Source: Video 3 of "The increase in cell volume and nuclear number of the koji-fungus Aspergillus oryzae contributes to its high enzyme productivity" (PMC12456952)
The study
The authors examine hyphal cell volume and nuclear number in A. oryzae, a multinucleate filamentous fungus used in Japanese fermentation and for enzyme production, and compare strains, species and growth conditions.

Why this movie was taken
It is part of the live-imaging description of how hyphae and their nuclei change over time in culture. The strain is RIB40 expressing the histone fusion H2B-GFP, so green marks nuclei; no drug or other treatment is mentioned. The grey image, apparently transmitted light, shows the hyphal outlines. Imaging was on an inverted epifluorescence microscope with the stage at 30 °C. The movie opens with two views side by side and ends with a single, more magnified view; the paper does not explain this layout, how the views relate, or whether the clock restarts between them. Elapsed time is printed in minutes (0 min in the first frame, 225 min in the last); the frame interval is not stated. Scale bar 10 µm, printed in the opening view.

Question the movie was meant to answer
How do the number and arrangement of nuclei, and the shape of the hyphae, change over time, if at all, and where?

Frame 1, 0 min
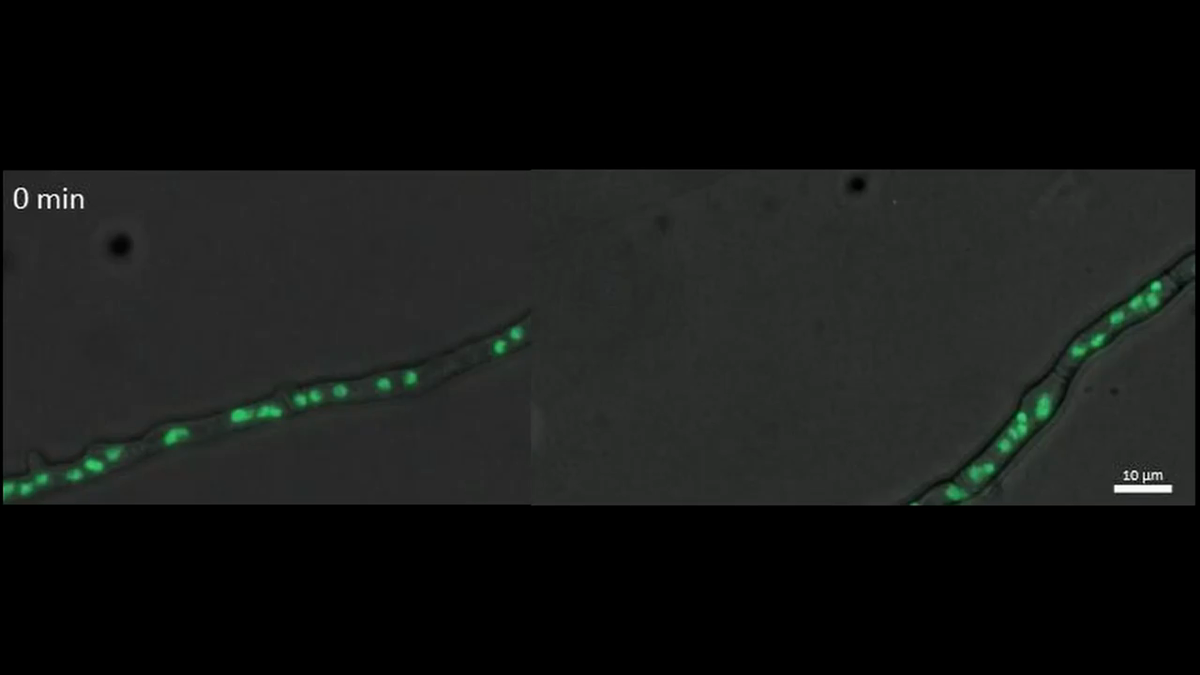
Each hypha of *A. oryzae* is a walled tube that lengthens at its tip, where vesicles deliver membrane and wall material, and can branch behind it. Septa divide the tube into compartments, but in related fungi their central pores let cytoplasm pass and can be plugged. Each compartment holds many nuclei in common cytoplasm. Their number can rise by mitosis without cell division, while microtubules, motors and cytoplasmic flow spread them along the tube. H2B-GFP sits in chromatin, so it reports each nucleus's position and, at this resolution, some of its shape. The movie asks whether nuclear number rises, and whether the hypha widens or branches along with it.

At the start, both hyphae are already multinucleate but slender, roughly 4–5 µm wide. In one, close to twenty nuclei lie mostly in single file, some paired or touching, with nearly empty stretches between groups. A short lateral bump on its wall, and a fainter one farther along, may be early branches. In the other, nuclei are packed more closely on either side of a narrowed, cross-walled site, probably a septum. Just beside it, one wall already bows outward as a low dome, perhaps another branch beginning. Touching nuclei could be recent sisters or merely neighbours, and one frame cannot separate these. Neither view includes an established growing tip, so these are segments behind the apex.

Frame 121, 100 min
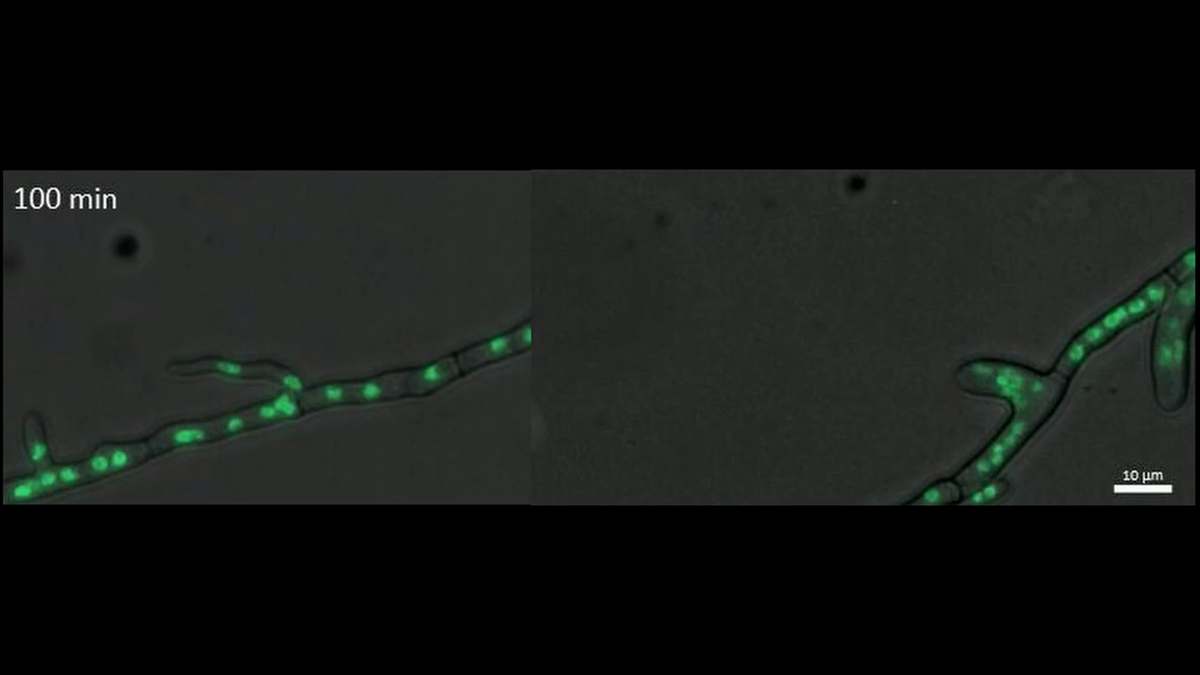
Both hyphae are now starting new growth axes behind their tips, and the branches come in two sizes. In the first hypha, the early bump was indeed a branch: it lengthens slowly and holds one or two nuclei. The fainter bump is a clear bud by 10 min and becomes a branch roughly 20 µm long but only 2–3 µm wide; one nucleus squeezes in by 45 min and a second only at 100 min. New cross-walls, probably septa, appear along the parent between about 35 and 50 min, while its nuclear count stays near twenty, so the branch nuclei could simply have migrated in.

In the other hypha, the low dome beside the septum keeps bulging, nuclei move into it from about 40 min, and from about 60 min it extends as a branch about 6 µm wide. A septum closes the far end of this compartment at about 40 min, beside a short new branch that takes in two nuclei. Another broad tube enters view by 80 min and advances about 0.5 µm/min. Wider branches probably reflect a larger secretory zone at the tip. More nuclei seem to fill the branching compartment, but no condensed chromatin is seen, so nuclei separating out of clumps could explain much of this.

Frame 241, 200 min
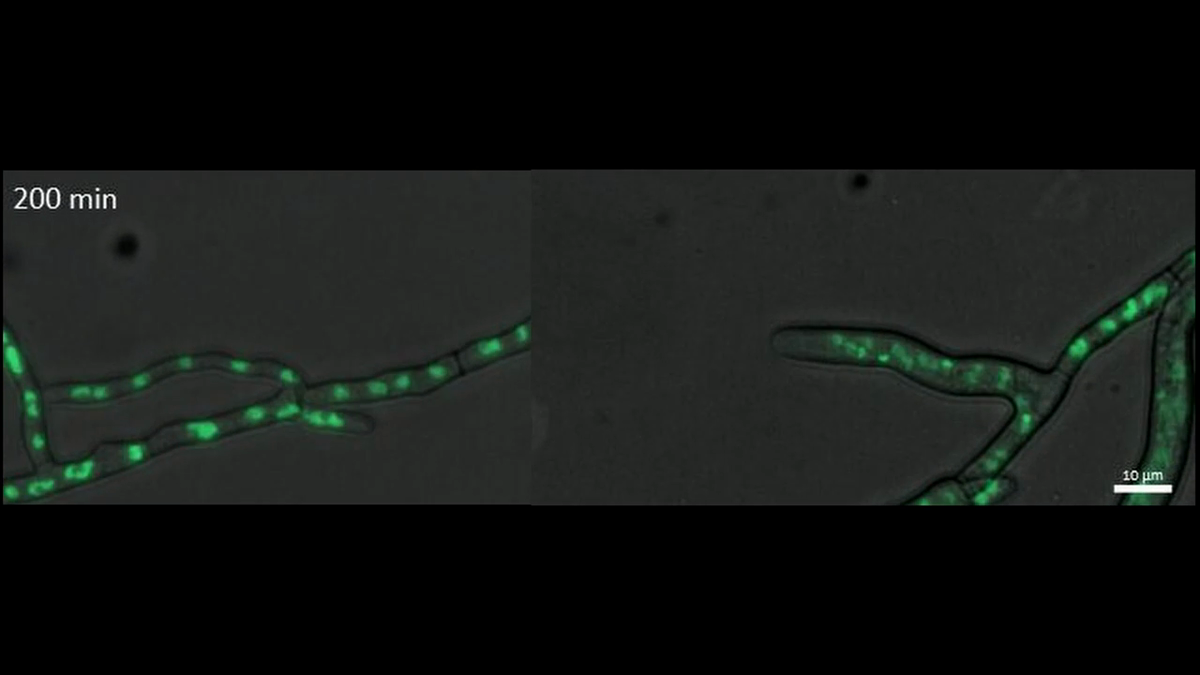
Nuclei now divide in local, nearly synchronous bursts while both hyphae put growth into their branches. In the first hypha, the compartment that includes the thin branch goes first: its five nuclei become small compact dots at 110 min and ten rounder nuclei by 115 min, an exact doubling. The nucleus just beyond the parent's next septum also splits at 110 min, but the compartment on the thin branch's other side keeps large, bright nuclei. The compartment with the oldest branch divides at 150 min, as that branch grows out of view. Condensation and separation fit within about one 5 min step, as reported for *A. oryzae* tip compartments (PMC7275602). The thin branch then holds about six nuclei in single file and gains roughly 20 µm, slowing as it nears the oldest branch; contact or fusion cannot be judged. A third branch emerges opposite its base by about 130 min, beside the septum, and a few of the undivided bright nuclei enter it.

In the other hypha, the broad branch's nuclei become compact dots at 125 min, those of the second broad tube at 130 min, and the row across the septum at 140–145 min, after which that row is more numerous. The branch stays about 6 µm wide and advances about 30 µm, somewhat slowly around its division and fastest near the end, with many crowded nuclei behind a nucleus-free tip where vesicles probably gather. Septa therefore seem to separate mitotic timing, though not always.

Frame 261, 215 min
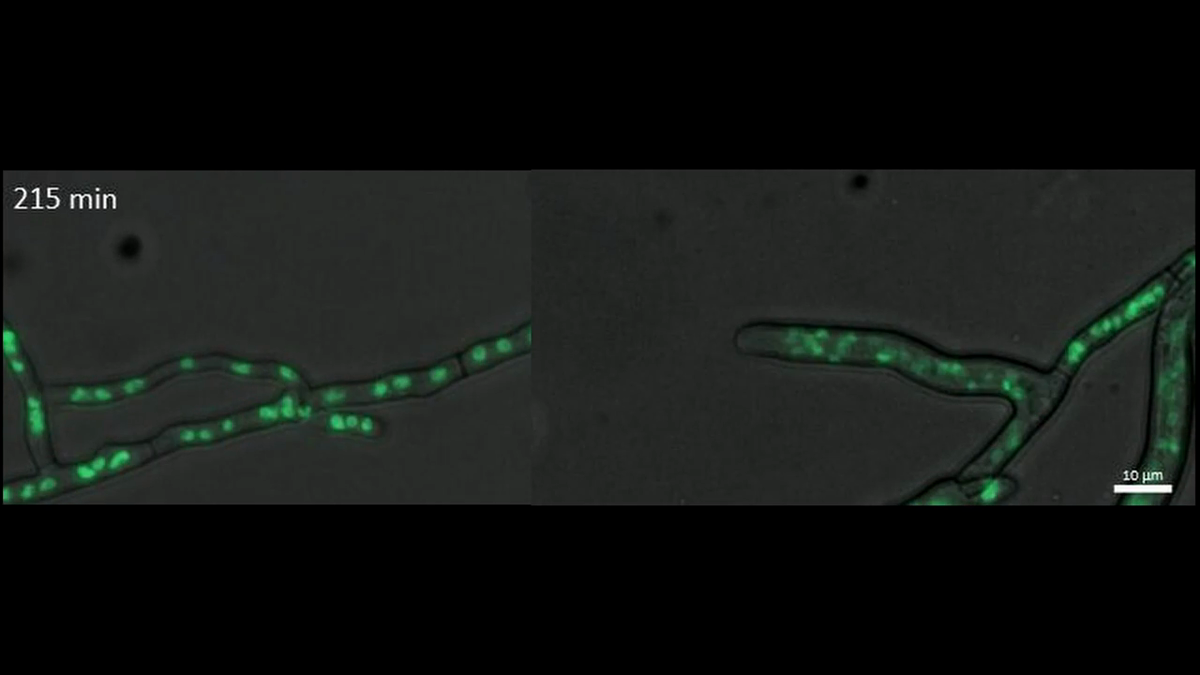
Nuclei in another compartment of the first hypha now divide nearly in step, about 100 min after the thin branch's compartment did. At 205 min, the parent segment beside the branch bases and the third branch hold about seven large or elongated nuclei. By 210 min, most have given way to small, bright, compact dots, probably condensed or newly separated chromatin, while one bright group lags slightly. By 215 min, there are ten or more rounder nuclei, at least three of them in the third branch. This is too fast and too local for migration alone, and it shows that the third branch shares this compartment's cell cycle. The thin branch keeps about six nuclei, still in the interphase that followed its own division, and the group beyond the other septum in the parent shows no comparable change. A cell-cycle signal shared within a compartment, with pores closed between neighbours, would explain this; in *A. nidulans* septal pores close at mitosis (PMC8999480).

In the other hypha, the row across the septum spreads out and looks more finely spaced, but no compact dots appear, so this is probably regrouping rather than a second division. The broad branch advances about 6 µm, and its crowded nuclei show no condensed phase.

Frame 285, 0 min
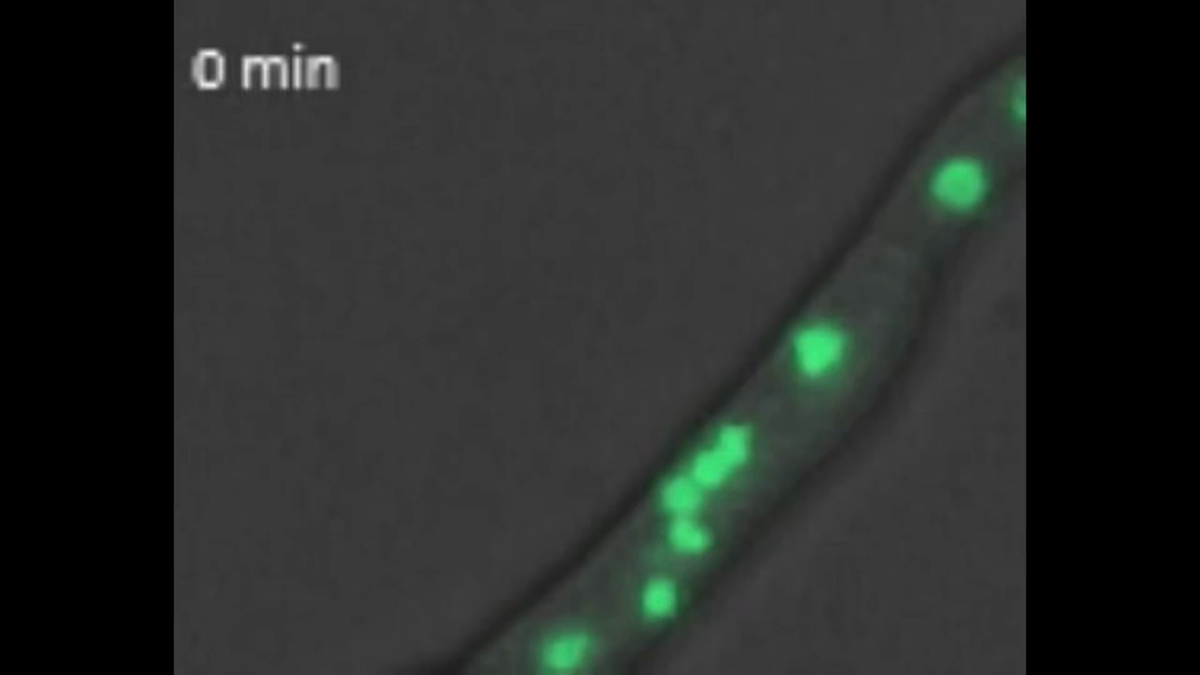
This is a new starting point, not a loss of nuclei: the movie has cut to a magnified view with its clock back at zero. It may enlarge one of the earlier hyphae, but the frame alone cannot confirm that, and without a scale bar here I would not compare widths.

This segment is already multinucleate, with about eight nuclei plus one cut off at the edge. About four small nuclei touch in an irregular chain, while the two toward the far end are larger and stand apart. The small ones could be recent daughters and the large ones further into interphase, but nuclei stacked in depth could look similar.

The tube is wider on the cluster's side of a constriction, where one wall bows outward. That could be an incipient branch or an old growth irregularity, and no cross-wall is clear at the constriction. Later frames can test whether the bulge extends and whether the chain spreads or divides.

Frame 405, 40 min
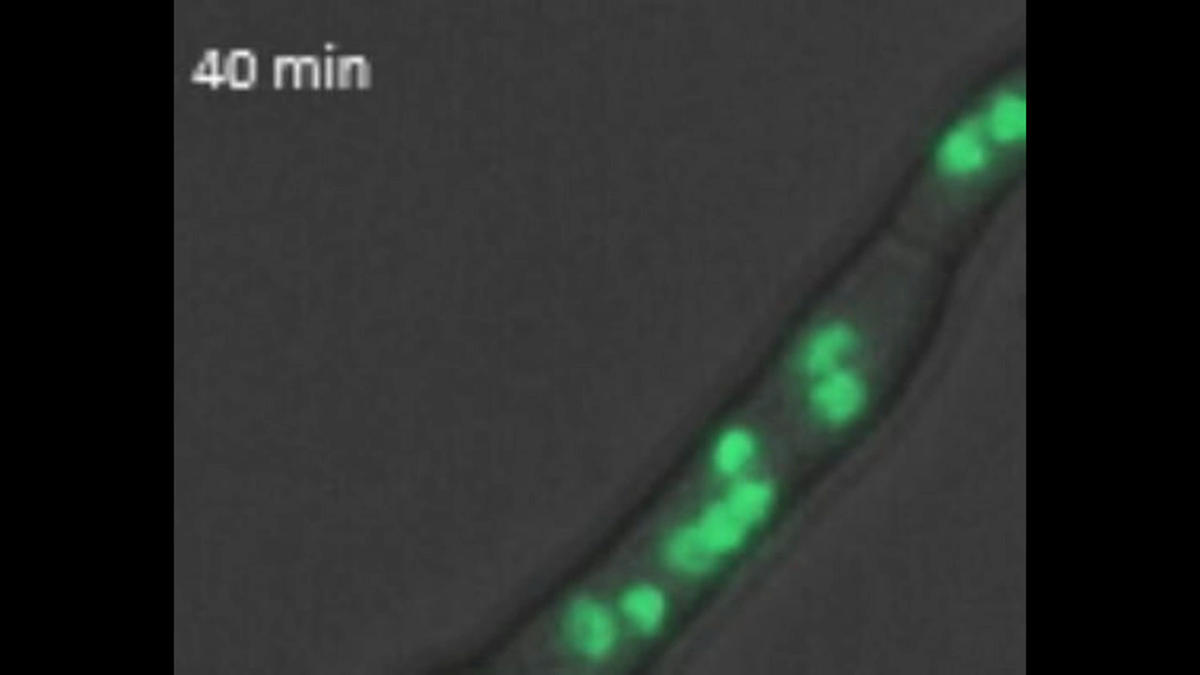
The segment is partitioning itself with a cross-wall while its nuclei hold steady at about eight, so this looks like interphase rather than another round of division. A thin line spans the constriction by 20 min and persists, probably a septum completed or thickened here, although a focus change could also reveal an existing one. In *A. nidulans*, septation is coupled to mitosis, so a division just before this clip would fit.

The small nuclei in the chain become larger and rounder within 5 min, supporting recent division followed by chromatin decondensation. Some then look ring- or crescent-shaped, probably because the nucleolus excludes most H2B-GFP.

Nuclei regroup repeatedly, forming pairs, a triplet, then a near-single file at 25 min, before clustering again. Motors and cytoplasmic flow probably shuffle them, so touching nuclei are not reliably sisters. None is seen crossing the septum, and the bulge does not extend, which weakens the idea of an incipient branch.

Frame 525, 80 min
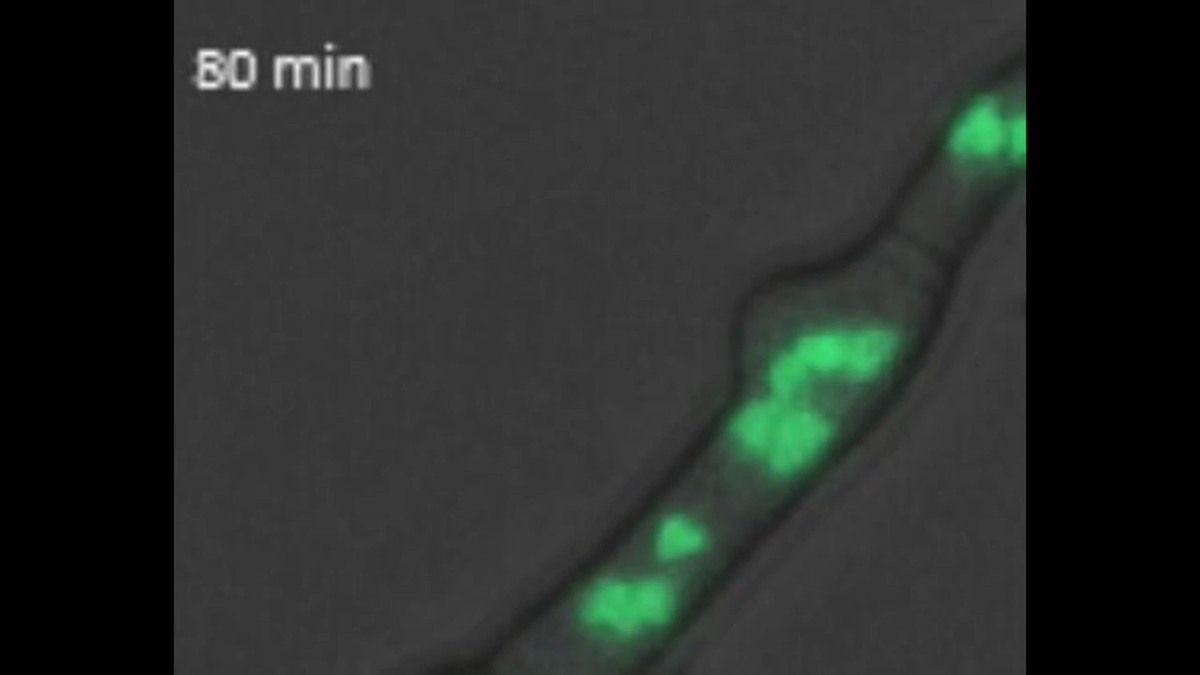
The compartment is now starting a branch just beside the septum. Its wall begins to bow outward by about 50 min, on the side opposite the old bulge, and by 80 min this has become a broad, rounded dome. From 60 min the septum, dome and every nuclear cluster match the second opening hypha from its own 0 min, so this is the same hypha, recorded from an hour earlier. The old bulge stays put, so it was probably just an irregularity. The wall here must have been locally loosened and supplied with new membrane and wall material, probably by vesicles directed to a new polarity site. Turgor would then push it outward, and the dome could later narrow its growth to a tip.

Nuclei gather at the base of the dome but have not entered it. The middle group moves up beside the pair nearest the septum, leaving one nucleus and a small cluster behind. Overlap makes the count uncertain, but about eight or nine fit, and no condensed or separating chromatin is seen. The branch therefore appears to start without a visible round of mitosis, with existing nuclei repositioned by motors or by cytoplasm flowing toward the new growth site.

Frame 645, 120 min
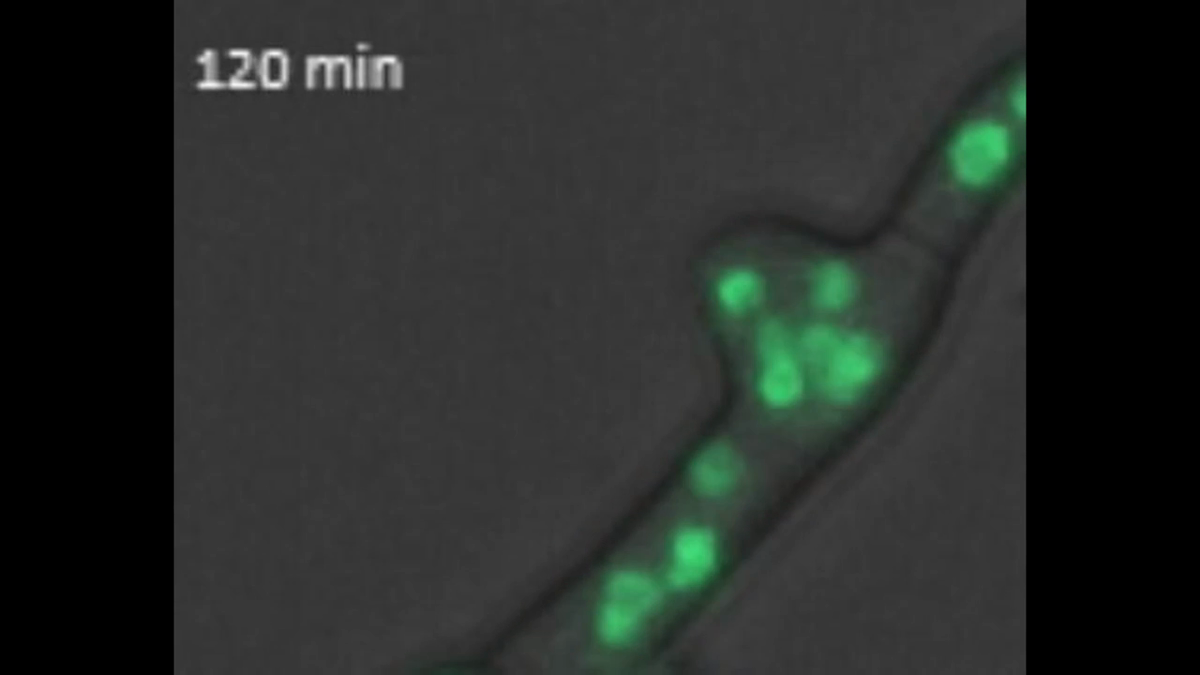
The dome is turning into a true branch, and nuclei are now moving into it. It enlarges little until about 110 min, then pushes outward by 120 min, so growth is probably being focused onto one side of the swelling as vesicle delivery there becomes established. The branch stays nearly as broad as its parent.

Nuclei linger in tight clumps below the dome until 90 min. By 100 min they have loosened into separate bodies and a few occupy the swelling; by 120 min one leads, close to the advancing wall. Motors pulling along microtubules, or cytoplasm flowing toward the new growth site, could carry them in.

About ten or eleven nuclei can now be counted, slightly more than before. The clumps probably hid some, and a synchronous round should give nearly twice the number, so unclumping explains most of the rise; a few divisions between 90 and 100 min remain possible. Across the septum, the neighbour keeps its one or two visible nuclei, and none is seen crossing.

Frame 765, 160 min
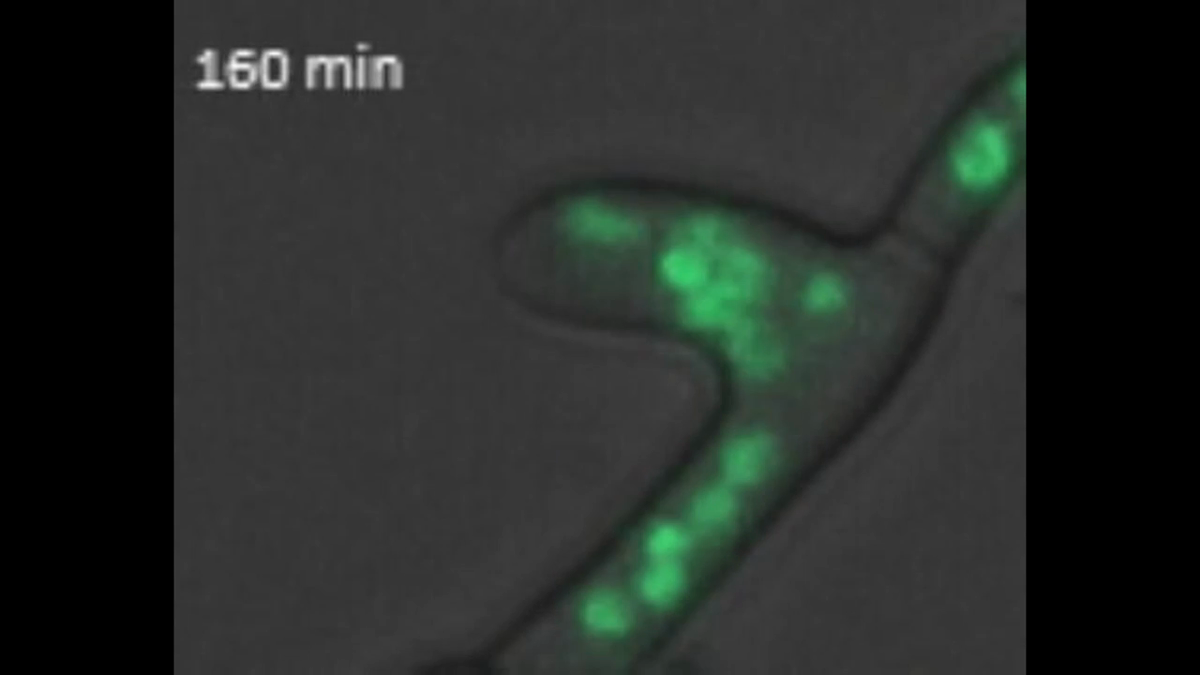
The branch has become a polarized hypha, lengthening from its tip and drawing nuclei in behind it. It advances at a nearly constant pace, gaining about one and a half times its own width in 40 min, and stays at least as broad as its parent. Steady growth along one axis suggests that vesicle delivery has settled at the tip, while the parent wall nearby keeps its shape.

Nuclei do not simply ride along with the tip. The leading nucleus falls back by 130 min, and the tip outruns the nuclei until 150 min. By 160 min a cluster has entered the branch and an elongated body lies near the tip, either one stretched nucleus or two overlapping. Such back-and-forth movement suggests intermittent motor pulling or bursts of cytoplasmic flow.

About 11–13 nuclei now fit, but overlap makes any gain uncertain. Ring and crescent shapes and the lack of a synchronous condensed phase favour interphase, so redistribution explains most of the filling. None is seen crossing the septum.

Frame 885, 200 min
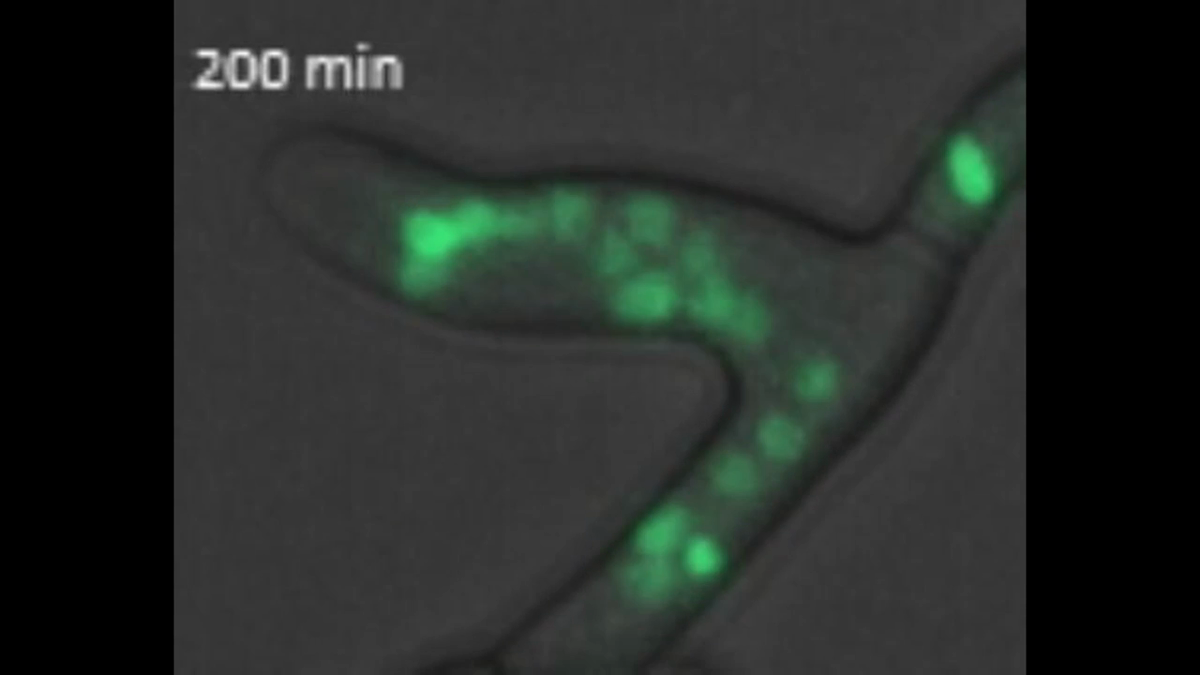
The branch's nuclei now pass through a nearly synchronous mitosis, ending the interphase inferred earlier; this is the burst seen in the opening view at its 125 min, now resolved. At 180 min they are large and crowded. By 185 min most have become small, bright, separated dots, probably condensed or just-segregated chromatin, and by 190 min many are rounder, dimmer or ring-shaped, as expected when daughters decondense and nucleoli re-form. About 15–17 nuclei now fit, against 11–13 before. This is less than doubling, so some probably did not divide or are hidden by overlap. A few bright, compact nuclei remain, suggesting imperfect synchrony.

Across the septum, the neighbouring nucleus keeps its ring or bean shape throughout the burst, supporting a cell-cycle signal confined to the compartment. By 200 min it is a compact oval, perhaps condensing later or simply turned.

The tip grows throughout, somewhat more slowly after 180 min, and its newest part is narrower. Nuclei regroup behind the clear apex in a stretched chain, probably pulled by motors or flow.

